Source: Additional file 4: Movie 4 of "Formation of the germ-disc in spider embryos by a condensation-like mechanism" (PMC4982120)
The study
The author labels cells in live and fixed spider embryos, and uses inhibitors, to examine the cellular basis of germ-disc formation. The germ-disc is the embryonic region that forms on one side of the yolk-rich egg; the remaining surface is extra-embryonic.

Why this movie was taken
It is a live close-up of a small group of labelled cells during germ-disc formation. A living embryo, with no inhibitor mentioned, was injected with FITC-dextran at stage 1, which labelled a clone of cells at the rim of the forming germ-disc. The dye (green) marks the perinuclear cytoplasm, which surrounds the nuclei and yolk granules; it does not mark cell membranes, so cell outlines are not directly shown. Single panel, fluorescence only, at room temperature. The printed clock runs from 5 to 490 min, apparently about 5 min per distinct frame. No scale bar is given. The bright spot at the left is not identified in the paper.

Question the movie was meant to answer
What happens to the labelled cells, and to the yolk associated with them, while the germ-disc forms?

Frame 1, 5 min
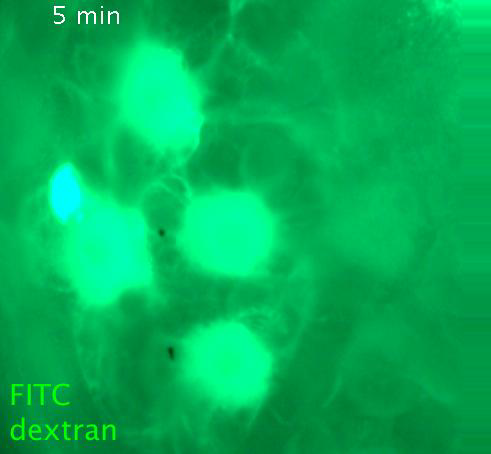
The early *Parasteatoda* embryo is a yolk-filled egg whose cleavage nuclei, each in an island of cytoplasm, rise to the surface and become a thin layer of large, yolk-bearing cells. From that layer, cells on one side gather into the dense germ-disc, while the rest stay extra-embryonic. Dextran is too large to cross membranes or gap junctions, so dye injected at stage 1 is normally inherited only by the injected cell's descendants. These cells lie at the disc's rim, where the movie can test whether they move together, divide, shrink or shed yolk.

At the start the clone is still loosely arranged and full of yolk. Four cells show a compact, intensely labelled mass of perinuclear cytoplasm, each presumably surrounding one nucleus, with wide gaps between them. The gaps are probably not empty: fine labelled strands leave the masses and curve around dim, rounded bodies, most likely yolk granules held in a thin cytoplasmic mesh. Each cell therefore probably extends well beyond its bright centre, though without a membrane marker its border is uncertain. Fainter haze farther out may be weakly labelled or out-of-focus cytoplasm, and the intense spot beside one cell remains unidentified. One frame cannot yet show movement or yolk loss.

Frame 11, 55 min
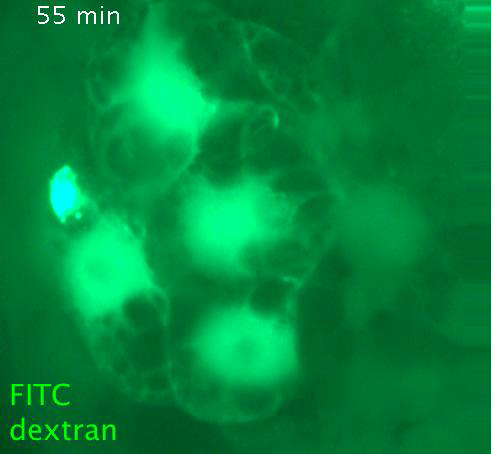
Two of the four cells are probably entering mitosis, while all four still carry their yolk and the clone's outer edge starts to round up and draw in. A dim round centre emerges in every perinuclear mass by 50 min, probably the nucleus, from which large dextran is excluded; falling overall brightness helps reveal it. By 55 min it has filled in within the uppermost and central cells, as nuclear envelope breakdown would do by admitting dextran. The left and lowest cells keep distinct nuclei in the same frame, so they are still in interphase and a focus shift across the whole clone is unlikely. No cell divides in these 50 minutes.

The same two cells also change shape: the uppermost has become drawn out and the central one indented, as if cytoplasm were rearranging around stiff granules or for mitosis. Strands at the clone's lower edge first ran out of view but now close into smooth arcs around yolk beside two of the masses. This fits yolk-rich cell bodies pulling in their margins, perhaps through cortical actomyosin tension, though a focus shift could also sharpen the mesh. Dark granules remain within the mesh, so yolk shedding is not evident. Part of the earlier haze is a rounded mass, probably another cell, weakly labelled or deeper.

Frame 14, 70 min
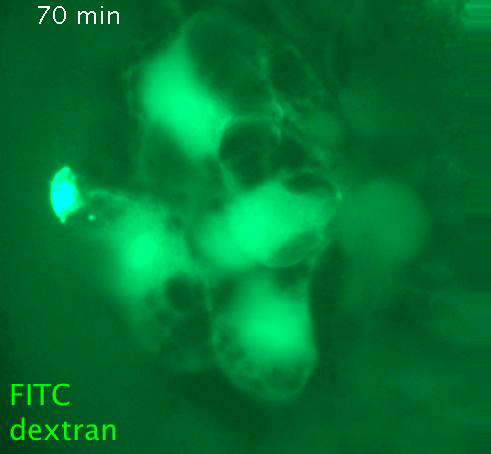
The clone is drawing together, and all four cells are now probably in mitosis. The nuclei of the left and lowest cells persist to 60 min and fill in by 65 min, about 10 min after those of the uppermost and central cells, and by 70 min the left one has a bright centre. Nuclear envelope breakdown would do this by admitting dextran into a yolk-free nuclear region. A focus shift is less likely to blank the four nuclei in two steps, and none has reappeared. No cell has clearly split, although the central mass, among the first to lose its nucleus, is now elongated and lobed.

All four cells shift toward the faint neighbouring cell, most abruptly between 65 and 70 min, and the lowest also moves up toward the central one. The neighbour and the unidentified spot stay nearly still, so drift of the whole embryo is unlikely. Cortical contraction or rounding for mitosis could be pulling the cells in. Dark yolk granules move with the clone, still enclosed by labelled strands, so the cells are shifting position without obvious yolk loss.

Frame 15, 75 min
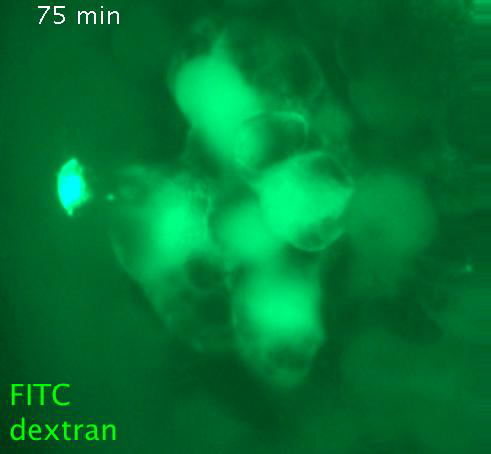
The central cell has probably divided. Its lobed mass of perinuclear cytoplasm has resolved into two within 5 min: a bright, sharply outlined one beside the faint neighbour, and a dimmer, blurrier one toward the left cell that probably lies deeper. This would fit daughter nuclei carrying their cytoplasm apart, and it comes about 20 min after this cell lost its dim nucleus. A deeper cell sliding into view could look similar, and without a membrane marker completed cytokinesis cannot be judged. The other three cells remain single.

The clone also tightens. Beyond a small shift shared by the neighbour and the unidentified spot, the uppermost and left cells move in toward the central pair, each by about a third of a perinuclear mass. The lowest cell moves up less than half as far. The left cell's outer side is now a smooth, continuous arc around its yolk, consistent with cortical tension drawing it in. Cytoplasmic rims still enclose rounded yolk bodies beside the uppermost and central cells, so the yolk is being carried along rather than visibly shed.

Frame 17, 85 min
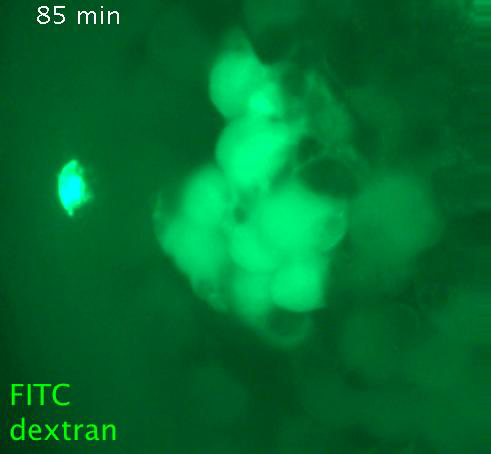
The clone has almost certainly completed a round of nuclear division, with its four cells slightly out of step. The central pair remains two, while the other three perinuclear masses lengthen or broaden by 80 min and each resolves into two by 85 min, making eight. Doubling in every cell makes a deeper cell sliding into view an unlikely explanation for the central pair. It also supports nuclear loss between 55 and 65 min as mitotic entry; doubling follows within about 20 to 30 min in each cell. Completed cytokinesis still cannot be judged without a membrane marker.

The clone's outer margins draw in sharply between 80 and 85 min, well beyond a small shift shared by the neighbour and bright spot, and the area the clone spans falls by nearly a fifth. This burst coincides with the splitting, so cortical contraction during division may help gather the cells. The yolk-filled spaces between the left, central and lowest cells largely close, yet rimmed granules remain beside the central cells and at the lower edge. The missing yolk may have moved deeper or been squeezed aside; shedding is not shown.

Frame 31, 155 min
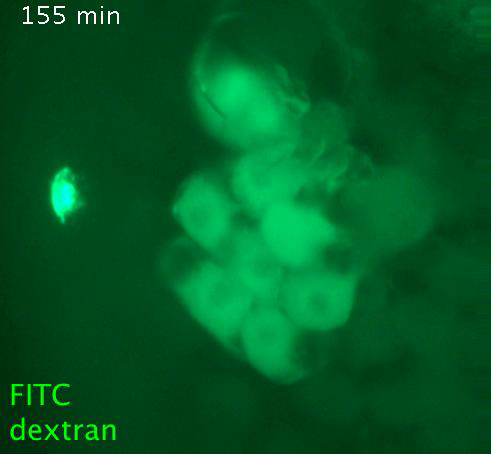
The eight daughters have returned to interphase, and no further division is clear. One central daughter regains a dim centre by 95 min, and most others follow by 155 min, consistent with re-formed nuclear envelopes again excluding dextran. Darker seams open between several perinuclear masses by 110 to 120 min and the masses become more discrete, so cytokinesis has probably separated the daughters, though membranes remain unseen.

The division burst partly springs back. From 90 to 120 min the left daughters move outward and the lower margin spreads, so the area the clone spans grows by almost a third, though it stays well below its size before division. The upper left daughter then draws back inward from 120 to 145 min while the clone's overall size holds, perhaps as cortical tension relaxes and partly recovers. Yolk is now mostly seen at the masses' margins. Beside the second cell from the top, broad loops around large dark bodies give way by 110 min to a ragged mesh, later crumpled, which could be yolk being broken up or left behind. The uppermost cell blurs while thin arcs outline a large dark body around it, so it probably lies deeper and remains yolk-rich; complete shedding is not shown.

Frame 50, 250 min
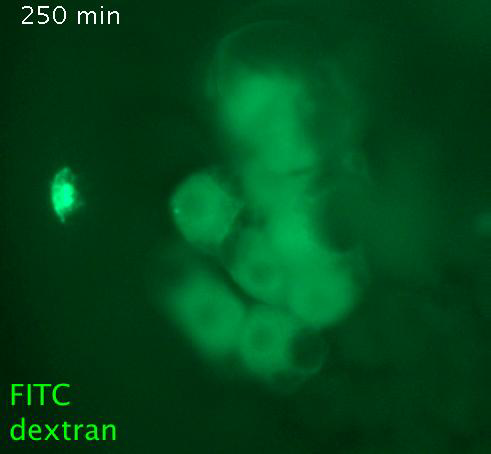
The eight cells stay in interphase and become compact, discrete bodies, with yolk set off to one side of the cytoplasm rather than spread through it. Dim nuclei persist in several cells and no clear division occurs. The uppermost mass has two lobes from early on that later blend, perhaps cytoplasm shifting away from its large yolk body or an overlapping cell.

The upper-left cell rounds up between 155 and 205 min, while a dark cleft opens between the lower-left and deeper central cells and widens by 250 min. The latter's nucleus becomes distinct, so it has probably risen toward the surface, though focus also changes late. Cortical tension could round these cells while adhesion loosens locally, so the clone is rearranging, not simply compacting.

Beside the lowest cell, yolk forms a sphere in a thin labelled rim by 235 min, probably still attached. The ragged mesh beside the second cell fades, consistent with yolk detachment, but shedding remains unproven.

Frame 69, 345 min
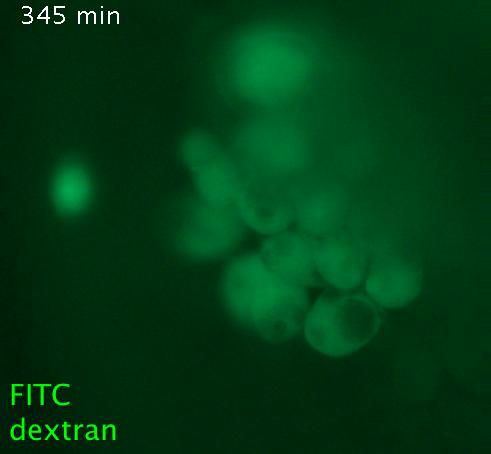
A second round of division passes through most of the clone, sharing its cytoplasm among smaller daughters. The lower-left cell loses its dim nucleus by 280 min and the central and lowest cells by 290 min; they lengthen, the lower-left appearing as two bodies by 300 min and the other two by 310 min. The right and upper-left cells keep nuclei until about 310 to 315 min. The right cell is paired by 340 min, and the upper-left cell is two-lobed at 345 min, probably still dividing. The cycle is therefore staggered across the clone. The two uppermost cells show no clear division, but a focus shift between 290 and 295 min blurs them.

Yolk is inherited rather than simply discarded. The sphere beside the lowest cell, crisply rimmed by 280 min, slips almost wholly out of view at 310 to 315 min as this cell splits. From 320 min a large dark granule, probably the same one, returns inside one daughter's smooth outline, with cytoplasm and a faint nucleus on the opposite side by 345 min. A granule can thus be hidden for a while without being lost. The central cell also carries a dark body, probably yolk, through 305 min, less distinct afterwards. Other daughters look largely yolk-free, which unequal partitioning could produce without shedding.

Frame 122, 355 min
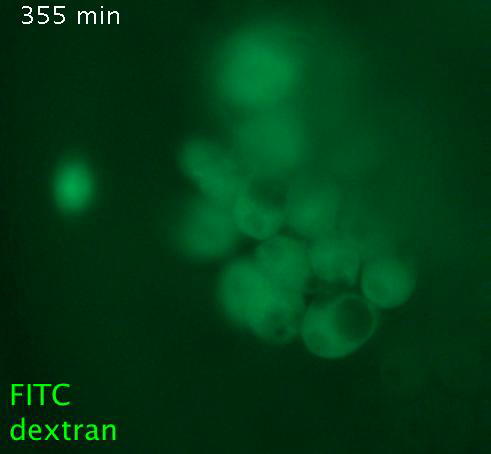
The daughters are settling back into interphase, and yolk remains inside at least some of them. The author's labels at 350 min mark a nucleus and a yolk granule in the lowest yolk-bearing cell, confirming the earlier reading. That granule stays within its thin labelled rim, so this cell sheds nothing here. A second daughter, near the middle of the clone, now shows a similar layout: a large dark body, probably yolk, lies on one side of its cytoplasm. A faint dark centre appears in the rightmost cell, consistent with its nucleus re-forming and excluding dextran.

Between the lowest cell and the central daughter above it, a dark gap opens by 350 min and persists. That daughter's smooth lower edge becomes ragged, with thin strands and a pointed extension beside the rightmost cell. Its cortex may be relaxing after division and remodelling its contacts, though yolk coming into focus could look similar. The upper-left cell stays two-lobed, its separation still uncertain.

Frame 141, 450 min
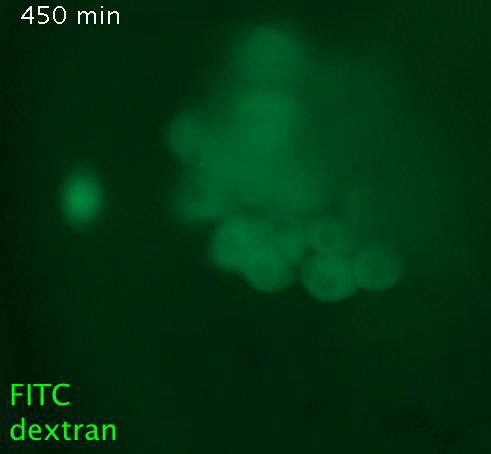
The lowest cell loses its large yolk granule from view and shrinks, the strongest evidence yet that these cells unload yolk. The granule's thin rim blurs by 370 min, only a shallow dark patch remains at 385 min, and by 395 min the cell has rounded up where the granule bulged, its outline about two-fifths smaller in area than at 350 min. Its nucleus moves from one side to the middle. Defocus alone is unlikely, because the outline and nucleus stay visible, and focus changes only afterwards, near 400 min. Cortical contraction may push the yolk inward and pinch it off. A granule tucked beneath the nucleus would look similar, as when it slipped from view around 310 min, but this time it stays hidden for about 50 min. Small rimmed bodies nearby from about 410 to 435 min could be remnants.

The yolk-bearing central daughter shows a parallel change: the dark body beside its nucleus fades between 365 and 385 min while the nucleus stays distinct, before the middle cells blur. The daughters are in interphase, with dim nuclei distinct in several by 385 min, and none clearly divides. The upper-left cell's two lobes separate, so its division probably finished. The lower margin draws toward the upper cells, mainly from 385 to 420 min; the shift after 435 min also carries the bright spot, so it is mostly whole-field drift.

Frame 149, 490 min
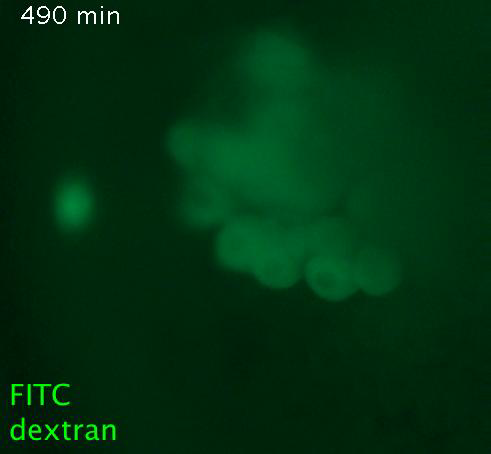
The daughters stay in interphase as small, rounded, closely packed cells, and the clone probably continues to tighten slightly. In the lowest cell the nucleus becomes a sharper dark centre from about 465 min, still ringed by cytoplasm, and no cell visibly divides. Its large yolk granule has not returned in the 90 min since it disappeared, far longer than the 5 to 10 min for which it was hidden during division, and the cell stays as small as it was at 395 min. That favours real yolk loss over a granule briefly tucked beneath the nucleus, although release was never seen directly and yolk deeper in the embryo would be invisible here.

The upper cells shift down with the unidentified spot while the lower margin holds its place, so the clone shortens slightly. It also moves a little farther from the spot. Continued cortical tension and adhesion could produce this slow gathering, but changing depth on a curved egg could contribute. The middle cells blur further, as does the cell just above the lowest one, probably because they lie deeper. Whether every daughter has unloaded its yolk therefore remains unresolved.

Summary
The early spider embryo builds its germ-disc from large surface cells whose nuclei sit in cytoplasmic islands among yolk granules. Inherited dextran lets one clone at the disc rim be followed. At 5 min, four perinuclear masses lie far apart, linked to thin strands around probable yolk. Two cells lose their nuclei by 55 min and the others by 65 min, probably entering mitosis. Between 65 and 85 min the clone draws together and its four masses become eight; it then partly loosens, and by 155 min nuclei have re-formed and darker seams suggest separate daughters. A second, staggered round runs from about 280 min to after 355 min in most of the clone, giving smaller, closely packed cells. The two uppermost cells show no clear division. Yolk becomes confined to one side of the cytoplasm, and some passes into daughters. The lowest cell's large granule slips from view at 310 to 315 min, returns, then fades between 355 and 395 min without returning, and the cell rounds up about two-fifths smaller in outline. A second daughter's dark body fades over 365 to 385 min. Cortical actomyosin and adhesion probably drive this compaction, but neither is labelled.

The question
The movie answers partly. It clearly shows labelled cells gathering and dividing into smaller, rounder daughters: compare 5, 75, 155 and 355 min. Division must account for some of the size reduction. Yolk is first carried with the cells (75 min), then sits to one side, and is still inside at least one daughter at 355 min. That cell later lacks its granule and is smaller, through 490 min, without dividing again, so yolk loss is the best reading. Release itself is never caught, membranes are unlabelled, several cells blur, and the same granule was once hidden and came back. Inward displacement therefore remains possible and clone-wide shedding is unproven. One clone cannot show how the whole disc forms.

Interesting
1. The clone tightens in a burst around the first division (65 to 85 min), then its span regrows by almost a third by 120 min. Mitotic cortical tension might help gather cells. Division cannot be the whole explanation: in the study's Movie 9 two tracked nuclei halve their separation without dividing, and its captions say that cytochalasin D, an actin inhibitor, blocks germ-disc formation whereas colchicine, a microtubule inhibitor, does not. Confidence is moderate for the timing, low for mitosis as the cause. Live myosin and membrane imaging through a division would test it.

2. The first round takes about 30 min from first nuclear loss to eight masses, whereas the second spreads over 75 min or more, and the uppermost, probably yolk-rich, cells do not clearly divide. Yolk load or position relative to the disc might set cycle length. Confidence is moderate for the staggering, low for the link because those cells are blurred. Nuclear-reporter lineages with yolk volume measured in 3D would test it.

3. One daughter holds a large granule while several others look nearly yolk-free, and its nucleus centres as the granule disappears; a second yolk-bearing daughter loses its dark body at about the same time. Unequal inheritance may leave some cells to unload yolk later. Confidence is moderate for the sequence in the first cell, low for generality. Dual membrane and yolk labelling in volume would show whether granules are pinched off, digested or moved deeper.

